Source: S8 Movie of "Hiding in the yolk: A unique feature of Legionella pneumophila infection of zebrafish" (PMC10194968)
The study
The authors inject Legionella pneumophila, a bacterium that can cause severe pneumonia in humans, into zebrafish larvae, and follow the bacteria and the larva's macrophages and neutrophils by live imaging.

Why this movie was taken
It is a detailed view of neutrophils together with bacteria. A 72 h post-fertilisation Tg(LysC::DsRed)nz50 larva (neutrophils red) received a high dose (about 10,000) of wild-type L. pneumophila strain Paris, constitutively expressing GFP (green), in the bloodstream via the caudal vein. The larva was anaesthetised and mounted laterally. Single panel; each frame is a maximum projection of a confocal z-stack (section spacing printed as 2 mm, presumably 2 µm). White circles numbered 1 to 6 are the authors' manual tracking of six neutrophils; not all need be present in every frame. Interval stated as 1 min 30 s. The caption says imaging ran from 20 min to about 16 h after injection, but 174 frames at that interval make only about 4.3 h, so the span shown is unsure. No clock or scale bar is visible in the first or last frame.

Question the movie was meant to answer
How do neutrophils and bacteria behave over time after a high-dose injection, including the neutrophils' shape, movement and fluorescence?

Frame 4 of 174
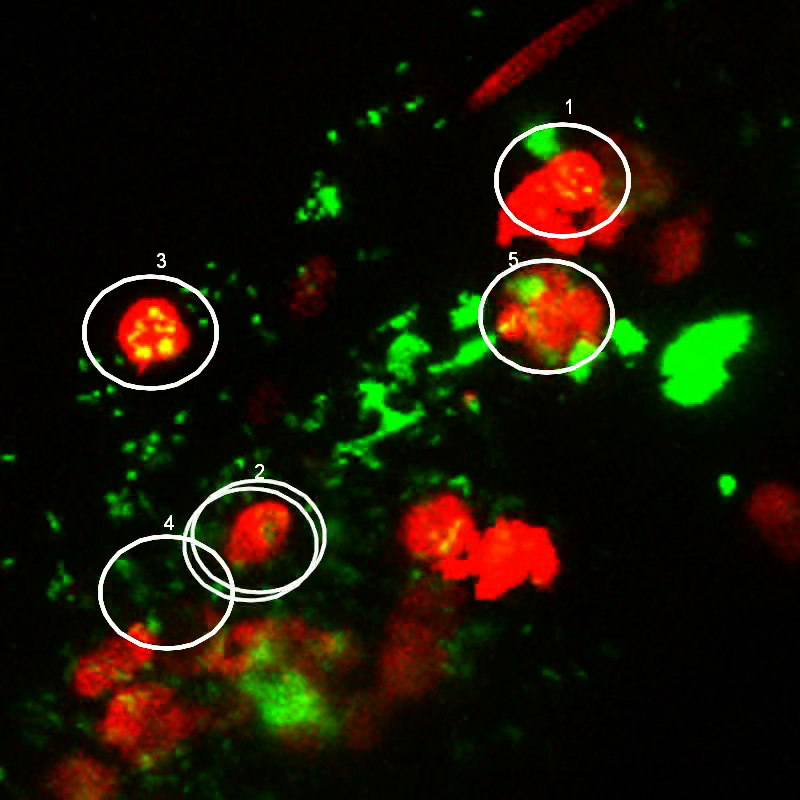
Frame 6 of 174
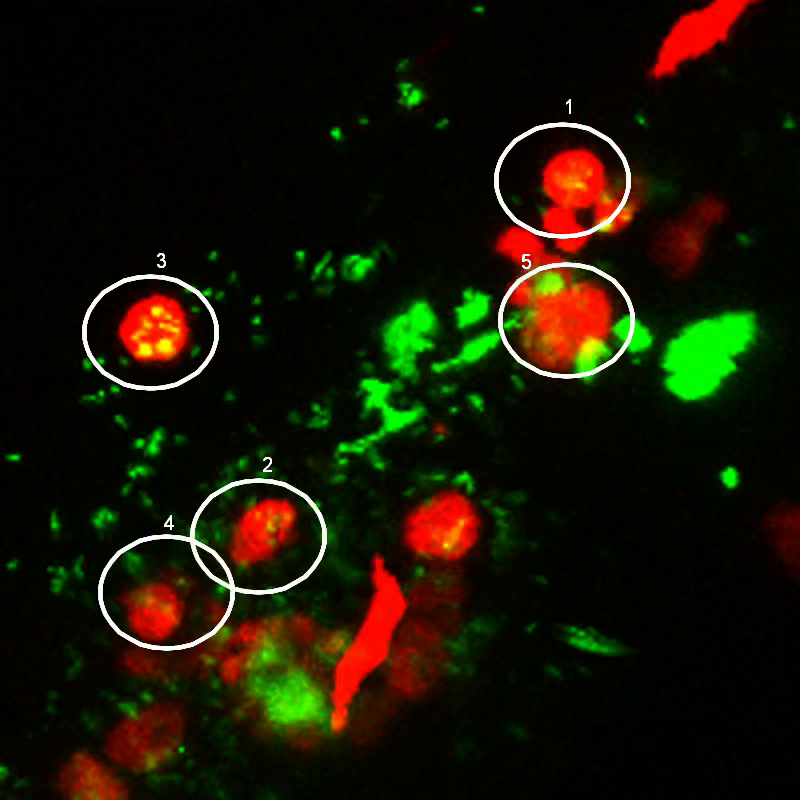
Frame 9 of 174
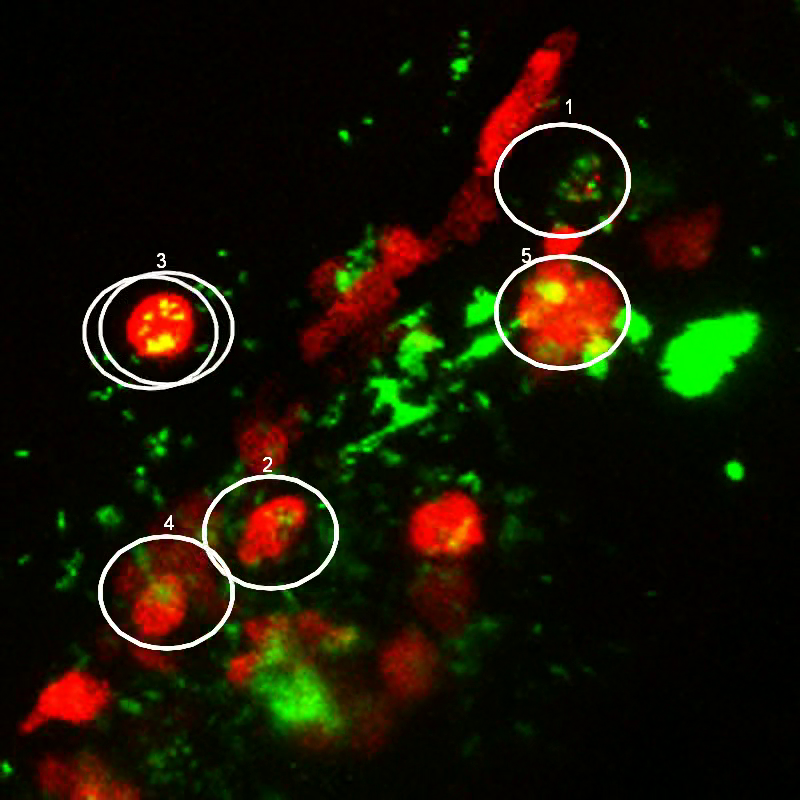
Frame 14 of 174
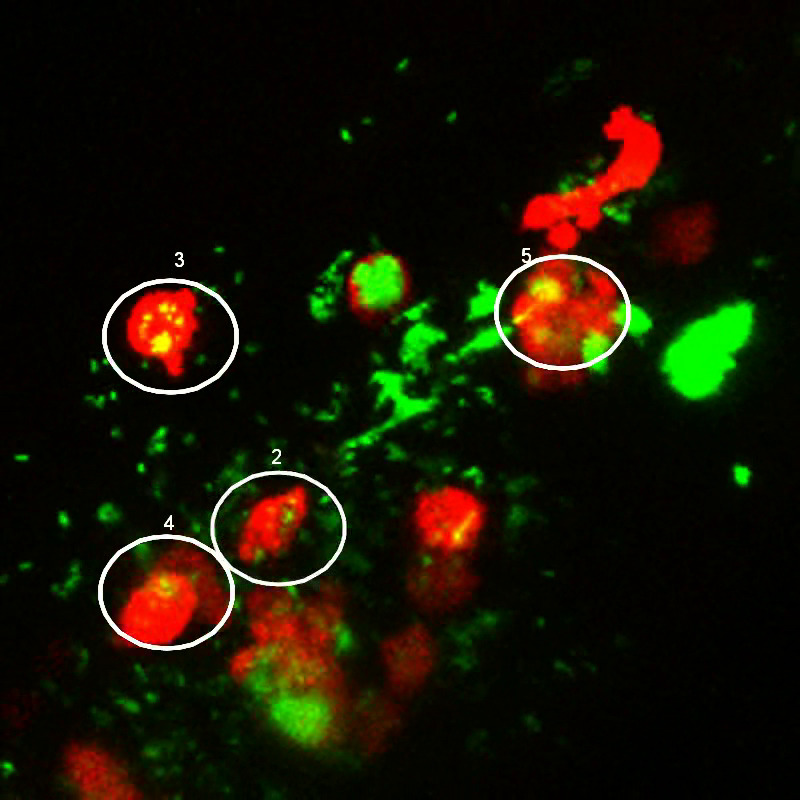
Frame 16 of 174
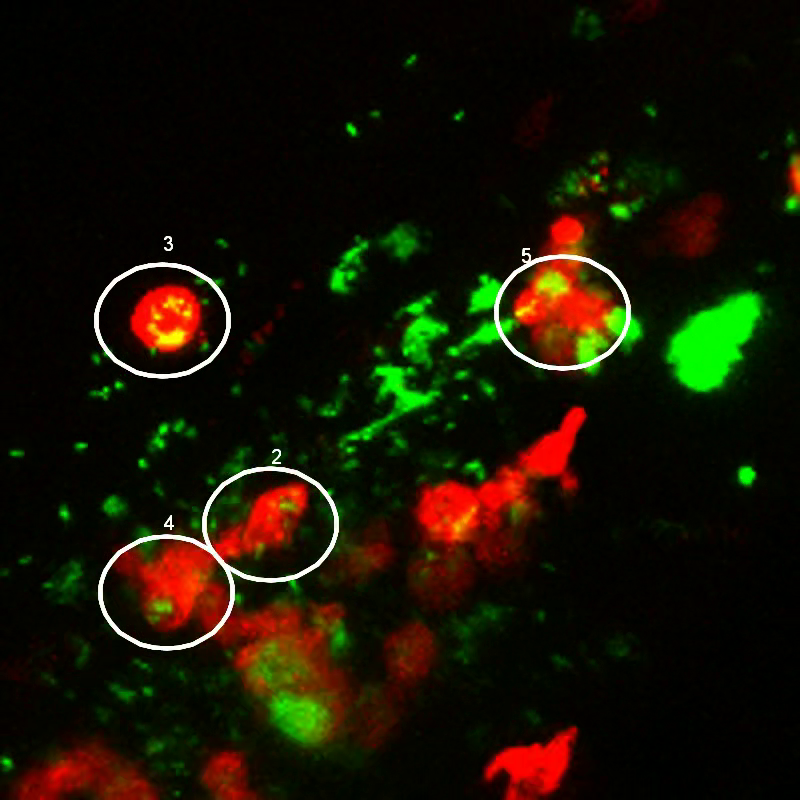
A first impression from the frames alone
Laden neutrophils are often lost within minutes of a visit by another, motile neutrophil. Seen: a visitor lies on neutrophil 1 in frames 4-6 and the cell is gone at 9. Another settles against neutrophil 2 at frame 22 and its DsRed is gone at 24. A branched visitor presses on neutrophil 3 at frame 30 and it is lost by 33. A branched neutrophil is close above neutrophil 4 at frame 49 and its DsRed is lost at 50. A very bright cell reaches the lower mass at frame 114 and the upper lobes are gone at 119. Inference: a cell about to rupture may leak attractants (lipid mediators, ATP) that draw visitors, or contact may tip a swollen cell into rupture. Chance is a real rival, because visits are frequent and neutrophil 4 survived several earlier ones.

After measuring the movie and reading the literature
Neutrophil visits before bursting look like coincidence
Bacteria-filled neutrophils in one fish larva vanish suddenly, and 6 of 14 had just been approached by another neutrophil, but about 3 or 4 would be expected by chance, so the visits are probably coincidence.

After a high dose of Legionella, neutrophils fill with bacteria, stop, and lose their red cytoplasmic label. The first reader noticed that several had just been visited by a motile neutrophil. I asked whether visits precede loss more often than they occur at any other time. Two things could not be tested: true contact in depth, because frames are projections, and repetition in a second larva.

The losses are real: neutrophils 1-4 go from bright to almost nothing in one 1.5 min frame, often leaving bacteria in place. The visits are partly as described. Neutrophil 3 is touched at frame 30 and gone at 33; neutrophil 2 is touched at 22 and gone at 24; a lower lobe is touched at 115-116 and gone at 118. Neutrophil 1's bright visitor left about 5 min before loss, and neutrophil 4's last visitor did not touch it, while 18 earlier contact frames had been survived.

The list is incomplete. Two cells vanish together at 69->70 with no fast visitor near, though slow neighbours lay beside one; others go at 49->50 and 166->167 without contact; a cell touched at 75-77 is gone at 78. Of 14 abrupt losses, 6 had a fast visitor within about 10 um in the preceding 3 min, against 3.5 expected by shifting the end time along each cell's own lifetime (p=0.09). Of nine losses not on the reader's list, 2 did, against 1.5. Other thresholds gave p of 0.19 or more, and counting every arriving red body, slow or fast, gave 5-9 against 5.2-9.5. A strong association would very probably have been found; a weaker one might not. Visitors were no commoner before loss (30% vs 29% of frames) and did not gather afterwards (19%), unlike swarming.

S8 is a crop of the S7 high-dose panel, whose clock runs evenly through the paired losses. This excludes missing frames but means S7 is not a second larva. Its wider field gave 26 of 60 losses after a visit, 23 expected. The other two panels gave an apparent excess, set aside because moving cells that pause and leave imitate it.

The paper reports rounding and loss of fluorescence. Fig 5C shows a motile neutrophil close to, not touching, the dying one, with no comment on it found. In the nearest outside paper I opened, neutrophils engulf macrophages already dead of Shigella.

The visits are most likely coincidence. Why the cells die was not tested. Bunching of losses at 50, 70 and 78 is a fragile lead (p=0.01 with all cells, 0.23-0.26 with the clearest).

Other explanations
1. Contact tips a laden cell into rupture (about 10%). For: N3, N2, the lower lobe and (435,570) were lost within 1-3 frames of a touch (4 of 14). Against: no excess over lifetime-shifted controls; many survived contacts; in the dotA panel static red area holds at about 9,000-11,000 px for hours in packed, laden neutrophils, though that strain is avirulent, so it is a weak control.
2. Dying cells attract visitors (about 10%). Against: no rise before loss, and a fall after. Attractants were not imaged.
3. Local bursts of death independent of visits (separate lead, about 12%; compatible with coincidence). For: losses bunch at 49->50, 69->71 and 77->78, 7 near-synchronous pairs vs 2.1-2.3 expected, p=0.01, all 14 cells. Against: 2 pairs vs about 1, p=0.23-0.26, without four ambiguous cells.
4. Splice or focus artefact: excluded as far as testable. The burned-in clock advances 3:00 per two frames through 47-53 and 67-81, S8 matches S7 frame for frame, and green focus and drift show no jump.
5. Depth: frames are maximum projections, so 2D overlap need not be contact. Untested; it would weaken the claim further.

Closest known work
PMC10194968 (source; passages read): same cells, rounding and loss of DsRed; visits not analysed.
PMC3764221 (opened, passages; nearest outside paper; Shigella in zebrafish larvae): laden macrophages round up, lose red label and burst, and patrolling neutrophils engulf dead macrophages. Same: abrupt label loss, patrolling neutrophils. Differs: macrophages die and the neutrophil comes after death.
PMC8298094 (opened, passages): zebrafish pioneer neutrophils round up with intact membrane, then become swarm centres. Differs: persistent clustering, which is not seen here.
PMC7372224 (abstract only): calcium/connexin alarm signals and LTB4 organise swarms; the reader's proposed mechanism, untested here.
PMC10980821 (abstract only): NETotic neutrophils induce NETosis in others in vitro, density-dependent; relevant to the synchrony lead.
Left as new: nothing positive; only the negative result that visits do not exceed chance in this larva.

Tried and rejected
Time gap or focus jump behind paired losses: rejected. Post-loss recruitment: not seen. Concern that the fast-visitor detector misses slow neighbours: it does (one of the 69->70 pair had slow neighbours), so I repeated the test with all arrivals; still no excess. Automatic detection in the LD and dotA panels gave excess 'visits' (156/180 vs 140.8, p<0.001; 105/154 vs 93.6, p=0.01), which speak for the claim on their face; I set them aside because a motile cell that pauses and leaves counts as both visit and loss, and far too many 'losses' were called for larvae whose neutrophils mostly survive. The HD count of 60 shares this bias. Reader's subset alone (p=0.015): selected after the fact.

